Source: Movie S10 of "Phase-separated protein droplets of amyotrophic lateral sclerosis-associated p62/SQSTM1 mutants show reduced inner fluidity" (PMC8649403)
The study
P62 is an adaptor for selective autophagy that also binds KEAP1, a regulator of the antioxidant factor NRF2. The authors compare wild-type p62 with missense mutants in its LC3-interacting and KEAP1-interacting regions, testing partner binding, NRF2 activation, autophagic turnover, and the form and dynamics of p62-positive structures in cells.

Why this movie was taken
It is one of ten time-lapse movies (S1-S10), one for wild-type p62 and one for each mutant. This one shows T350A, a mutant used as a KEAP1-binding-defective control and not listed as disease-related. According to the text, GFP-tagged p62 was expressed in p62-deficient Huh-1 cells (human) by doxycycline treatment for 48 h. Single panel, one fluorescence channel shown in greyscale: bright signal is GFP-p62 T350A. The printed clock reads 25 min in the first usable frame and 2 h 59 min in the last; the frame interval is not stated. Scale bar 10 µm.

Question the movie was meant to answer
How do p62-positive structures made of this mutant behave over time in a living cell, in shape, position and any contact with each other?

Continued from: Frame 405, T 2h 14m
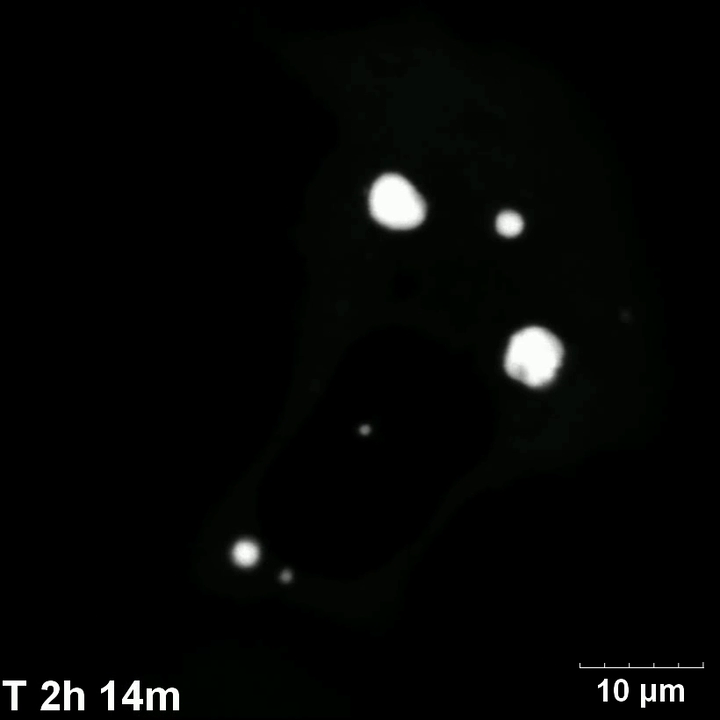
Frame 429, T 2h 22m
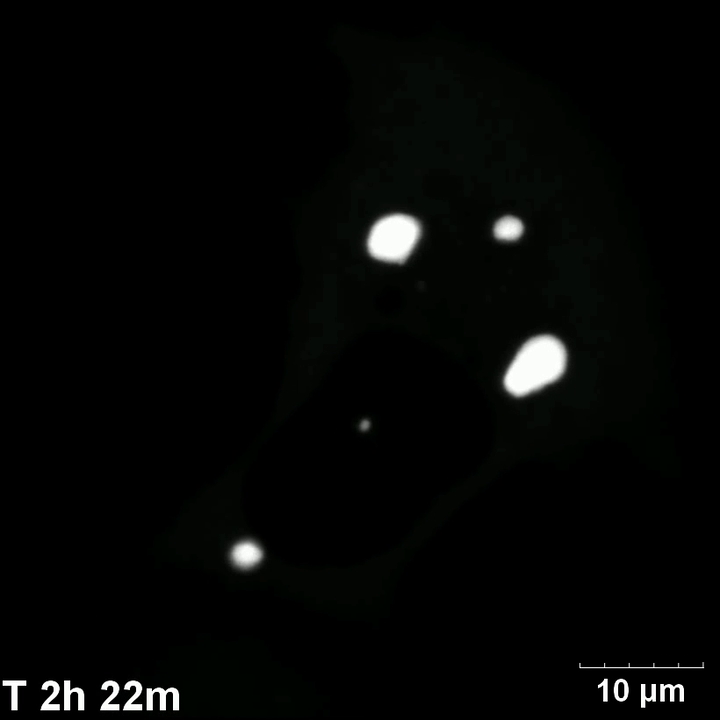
The T350A bead at the far end of the nucleus fuses with its larger partner, the seventh probable fusion. The two swing between about 3 and 4 µm apart until just after 2h 21m, when the bead touches the partner. At 2h 22m the separate bead is gone and the partner carries a blunt bump in its place. This contact-then-bump sequence takes a minute or less and argues against simple loss of focus, although overlap in depth cannot be fully excluded. So small a bead should merge quickly, since little material has to flow.

The condensate beside the nucleus recovers from its dim pocket by 2h 16m, supporting temporary indentation, but does not round up. It grows a blunt tail and waist, takes another brief notch on its upper flank at 2h 21m, and ends as a smooth teardrop about 6 µm long, narrowing toward the nuclear edge. Sustained squeezing or pulling, perhaps by the nucleus and cytoskeleton, probably outpaces surface tension here; hardening is unlikely, since the shape keeps changing.

The upper fused body rounds up by 2h 21m while shifting about 3 µm toward the nucleus, then becomes angular, so it too remains soft.

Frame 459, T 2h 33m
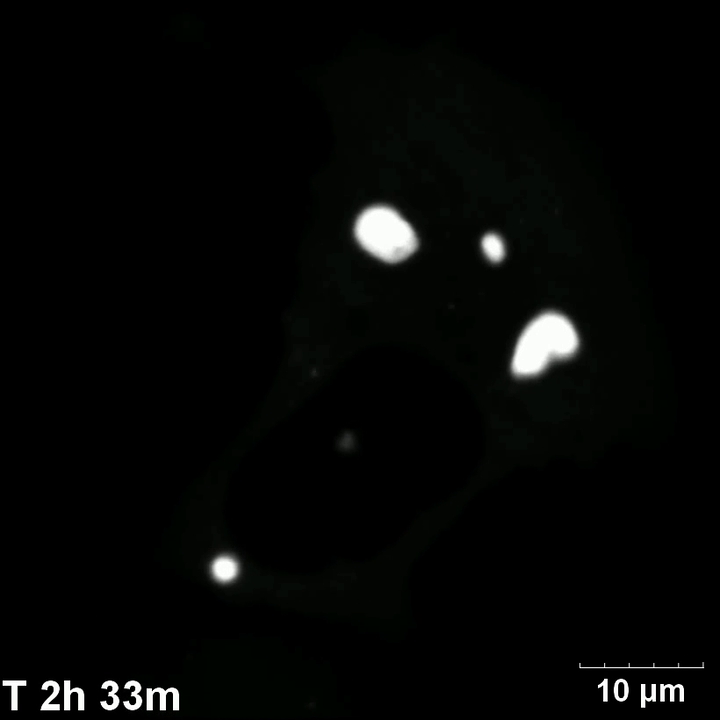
The T350A condensate at the far end of the nucleus completes the seventh fusion: the bump it carried at 2h 22m is absorbed within about a minute, and it stays a single, nearly round body, about 2.3 µm across, with no bead reappearing. No new fusion occurs; the other condensates stay roughly 9 µm apart.

The condensate beside the nucleus is bent more persistently than before. Its outer flank dips by about 2h 27m, becomes a ragged cleft at 2h 29m and is a deep, smooth notch at 2h 33m, giving a kidney shape. An organelle or filament bundle probably presses in and stays. The nucleus and condensate move apart, so squeezing by the nucleus is now a weaker explanation. The upper fused body is notched at 2h 29m but oval by 2h 33m, so general hardening remains unlikely; local stiffening beside the nucleus cannot be excluded without recovery.

The blurred nuclear punctum shifts about 2 µm with the nucleus, favouring a location inside or attached to it.

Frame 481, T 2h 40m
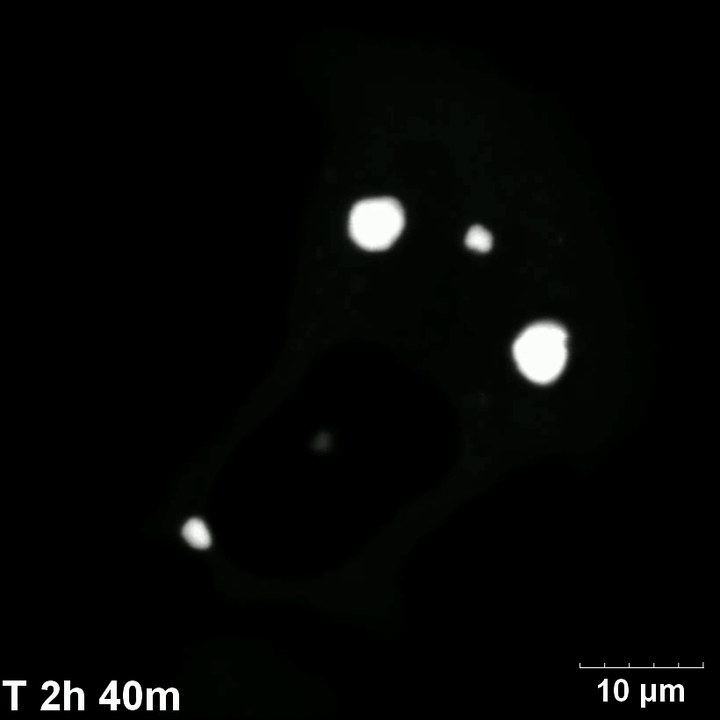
The T350A condensate beside the nucleus recovers from its persistent bend, which weakens my earlier suggestion that it might have stiffened locally. The kidney-shaped notch opens out by 2h 34m, leaving a tail toward the nucleus. That tail shortens, thins to a spur at 2h 38m and is gone by 2h 39m; no detached fragment appears, so it was probably drawn back in by surface tension. By 2h 40m the body is nearly round, about 4.4 by 5.1 µm, with only a small nick in its outer edge, perhaps from a new contact.

The upper fused body has a dim corner crossed by a dark streak at 2h 35m, which clears by 2h 38m, consistent with another temporary indentation. The condensate at the far end of the nucleus becomes oval from 2h 38m as the nucleus shifts about 2 µm toward that side, so squeezing against the cell margin is plausible. The nuclear punctum again moves with the nucleus. No condensates touch, and none fuse.

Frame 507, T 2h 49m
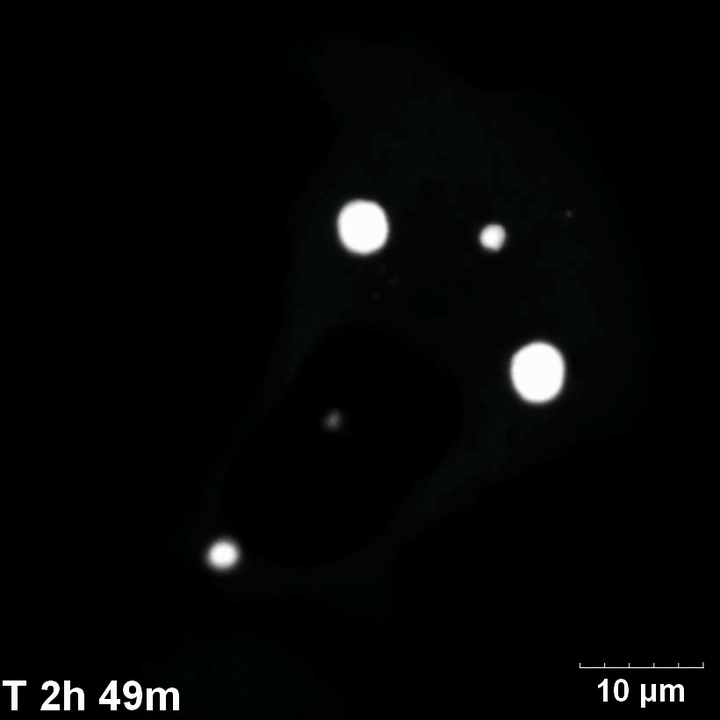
The T350A condensates again deform and recover without fusing, so the large bodies still behave as soft material about 90 minutes after the bridge beside the nucleus formed. That condensate keeps its outer nick at 2h 41m but fills it by 2h 43m, which fits a brief contact. It then broadens, points toward the nucleus at 2h 47m and is a smooth oval, about 5 by 4.4 µm, by 2h 49m.

The upper fused body flattens, then shows a dim knob beside a notch at 2h 46m. The knob shrinks to a corner and is gone by 2h 49m. With no satellite seen beforehand, local indentation is likelier than another fusion.

The condensate at the far end of the nucleus stays oval until about 2h 47m, then rounds to about 2.5 µm as the nucleus draws away, supporting the squeezing explanation, though tilt or focus may contribute. The nuclear punctum shifts about 2 µm in the same direction as the nucleus.

The upper neighbours drift from about 8.4 to 10.5 µm apart, so lack of contact still explains the absence of fusion.

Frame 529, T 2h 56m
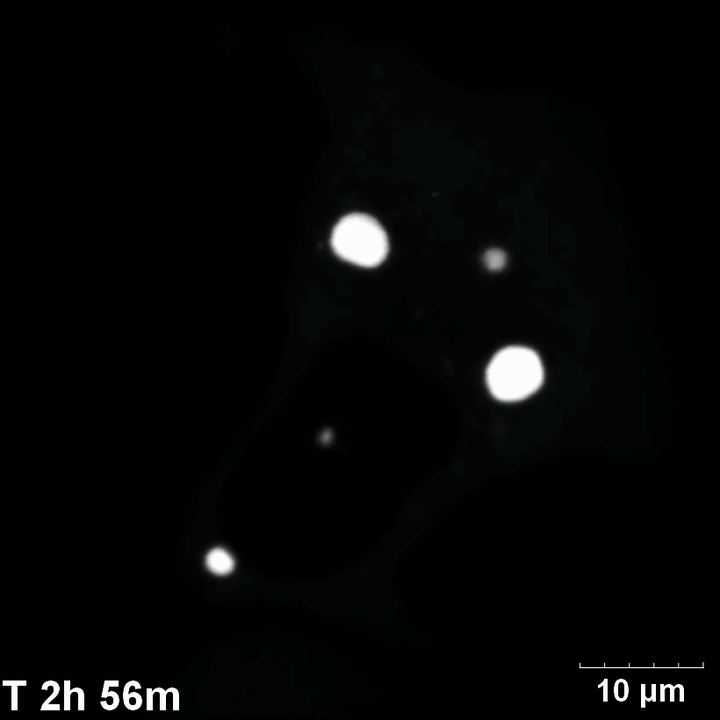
The T350A condensates stay soft but do not fuse, still limited by lack of contact: the nearest centres remain about 9 µm apart. The upper fused body stretches obliquely with one dim corner at 2h 51m-2h 52m, rounds by 2h 54m, then becomes a slanted oval of about 4.5 µm by 2h 56m. Such reversals within two to three minutes fit passing pressure from organelles or cytoskeleton opposed by surface tension. The condensate beside the nucleus shifts about 2 µm toward it, broadens at 2h 55m and is nearly round again at 2h 56m.

The small upper condensate dims steadily from about 2h 54m but keeps its width of about 2 µm. Drift out of focus is therefore likelier than dissolution or autophagic removal; regained brightness would support this.

The condensate at the far end of the nucleus turns oval at 2h 51m and is more compact by 2h 56m. The nuclear punctum moves about 1.5 µm, apparently with the nucleus, so an attachment to it or a location inside remains likely.

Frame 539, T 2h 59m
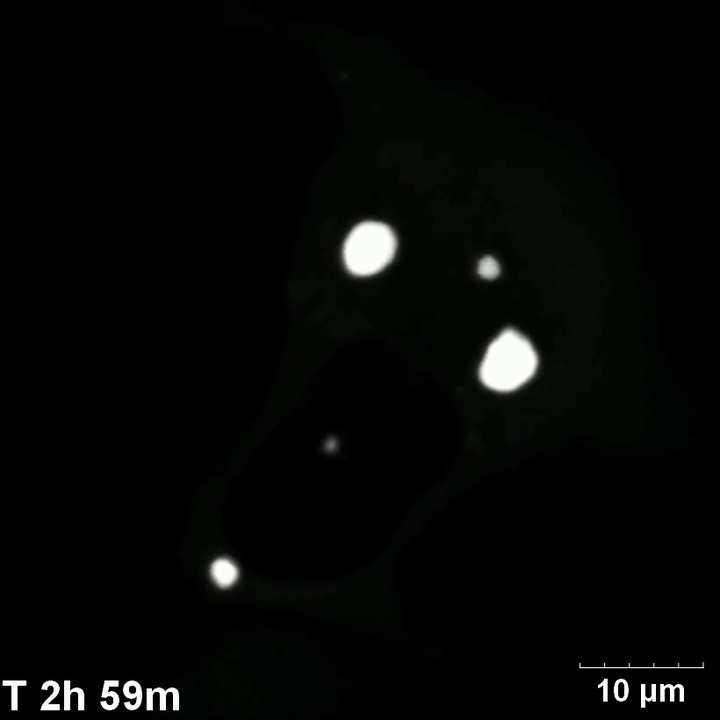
The T350A condensates finish the movie still soft and unfused. The small upper condensate regains much of its brightness and a sharper edge from about 2h 58m, supporting focus drift over dissolution or autophagic removal as the cause of its dimming.

The condensate beside the nucleus tapers toward the nucleus at 2h 57m, becomes egg-shaped by 2h 58m, then draws a blunt point toward the small condensate at 2h 59m. Their centres close from about 9.4 to 7.7 µm, but roughly 4 µm of cytoplasm still separates their edges and no bridge is visible, so local squeezing or pulling explains the point better than early fusion. The upper fused body flattens, then becomes oval along the opposite slant, which suggests changing outside forces, although rotation may contribute.

Across the movie, about seven probable fusions and repeated shape recovery indicate liquid-like, viscous condensates, so KEAP1 binding does not appear necessary for this behaviour. That agrees with other work, where T350A p62 forms round bodies even in Huh-1 cells lacking KEAP1 (PMC10350833). Whether KEAP1 changes the speed needs comparison with wild-type p62.

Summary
P62 polymerises through its PB1 domain and, in other work, forms condensates with ubiquitinated cargo. In this p62-deficient Huh-1 cell, GFP-p62 T350A, reported not to bind KEAP1 (PMC7782522), does much the same: most visible signal sits in a few cytoplasmic bodies, with a faint haze around them. Over about two and a half hours these coarsen from eight prominent bodies at 25 min to four at 2h 59m through about seven probable fusions, some with small satellites. Bridges form at 41 min, 1h 10m and 1h 18m. A satellite is absorbed around 1h 3m, a dumbbell resolves by 1h 48m, small bodies merge at 2h 2m-2h 7m, and a bead touches its partner at 2h 21m and is absorbed by 2h 23m. A faint speck may also have merged at 49 min. Small fusions round up within minutes; larger ones take about eight to twenty or more. Between fusions the bodies are notched, stretched and squeezed, probably by organelles, cytoskeleton and nucleus, then usually recover within minutes. After 2h 7m fusion is rare because the remaining bodies seldom meet.

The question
The T350A condensates are mobile and deformable, and they coalesce on some contacts. The movie answers this clearly for one cell. The best evidence is the contact, neck and oval sequence at 1h 8m-1h 13m, the bridge at 1h 18m becoming an oval by 1h 36m, and the kidney shape at 2h 33m recovering by 2h 40m. Their positions shift by several micrometres, largely like jostling. Contact does not guarantee prompt fusion: one pair stayed side by side from about 52 min to 1h 18m. The behaviour is liquid-like but viscous, so KEAP1 binding seems unnecessary for it. The companion movies agree: wild-type condensates (S1) also fuse, going from contact to oval in roughly ten minutes, and the bleached centre of one T350A body (S20) matches its rim again after about 6-7 minutes, so material mixes slowly inside. Earlier work called p62 bodies in Huh-1 cells low-liquidity gels for such slow recovery (PMC7782522). One body or cell per movie cannot show whether T350A changes the speed.

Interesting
First, coalescence can stall. The pair beside the nucleus nearly touched for about 25 minutes (see 1h 6m for their close approach), and a dumbbell neck persisted for about 10 minutes. A trapped membrane or filament could act as a barrier. The delay is clear; the cause is a guess. Co-imaging ER, autophagosomal membranes and microtubules, or correlative electron microscopy, would test it.

Second, the condensates seem to gain material. No large one visibly disappeared except by probable fusion, and their summed cross-section rises from about 31 to 40 µm², although fusion at constant volume should lower it. The body at the far end of the nucleus grew from about 2 to 3 µm² between 32 min and 2h 10m with at most a speck seen joining it. Continued doxycycline-driven synthesis may outpace autophagic removal; flattening, focus and the saturated signal could also contribute. Confidence is moderate for the growth in this plane, low for its cause. Z-stacks, doxycycline washout and LC3 imaging with and without lysosomal inhibition would help.

Third, a punctum within the nuclear outline persists through the movie, sharp at 32 min, 1h 48m and 2h 59m and blurred between. It follows the nucleus to within about half a micrometre while the nucleus wanders several. It may be nuclear p62 or a cytoplasmic body attached to the envelope. Confidence is high for association, low for compartment. Z-stacks with lamin and DNA markers would decide.

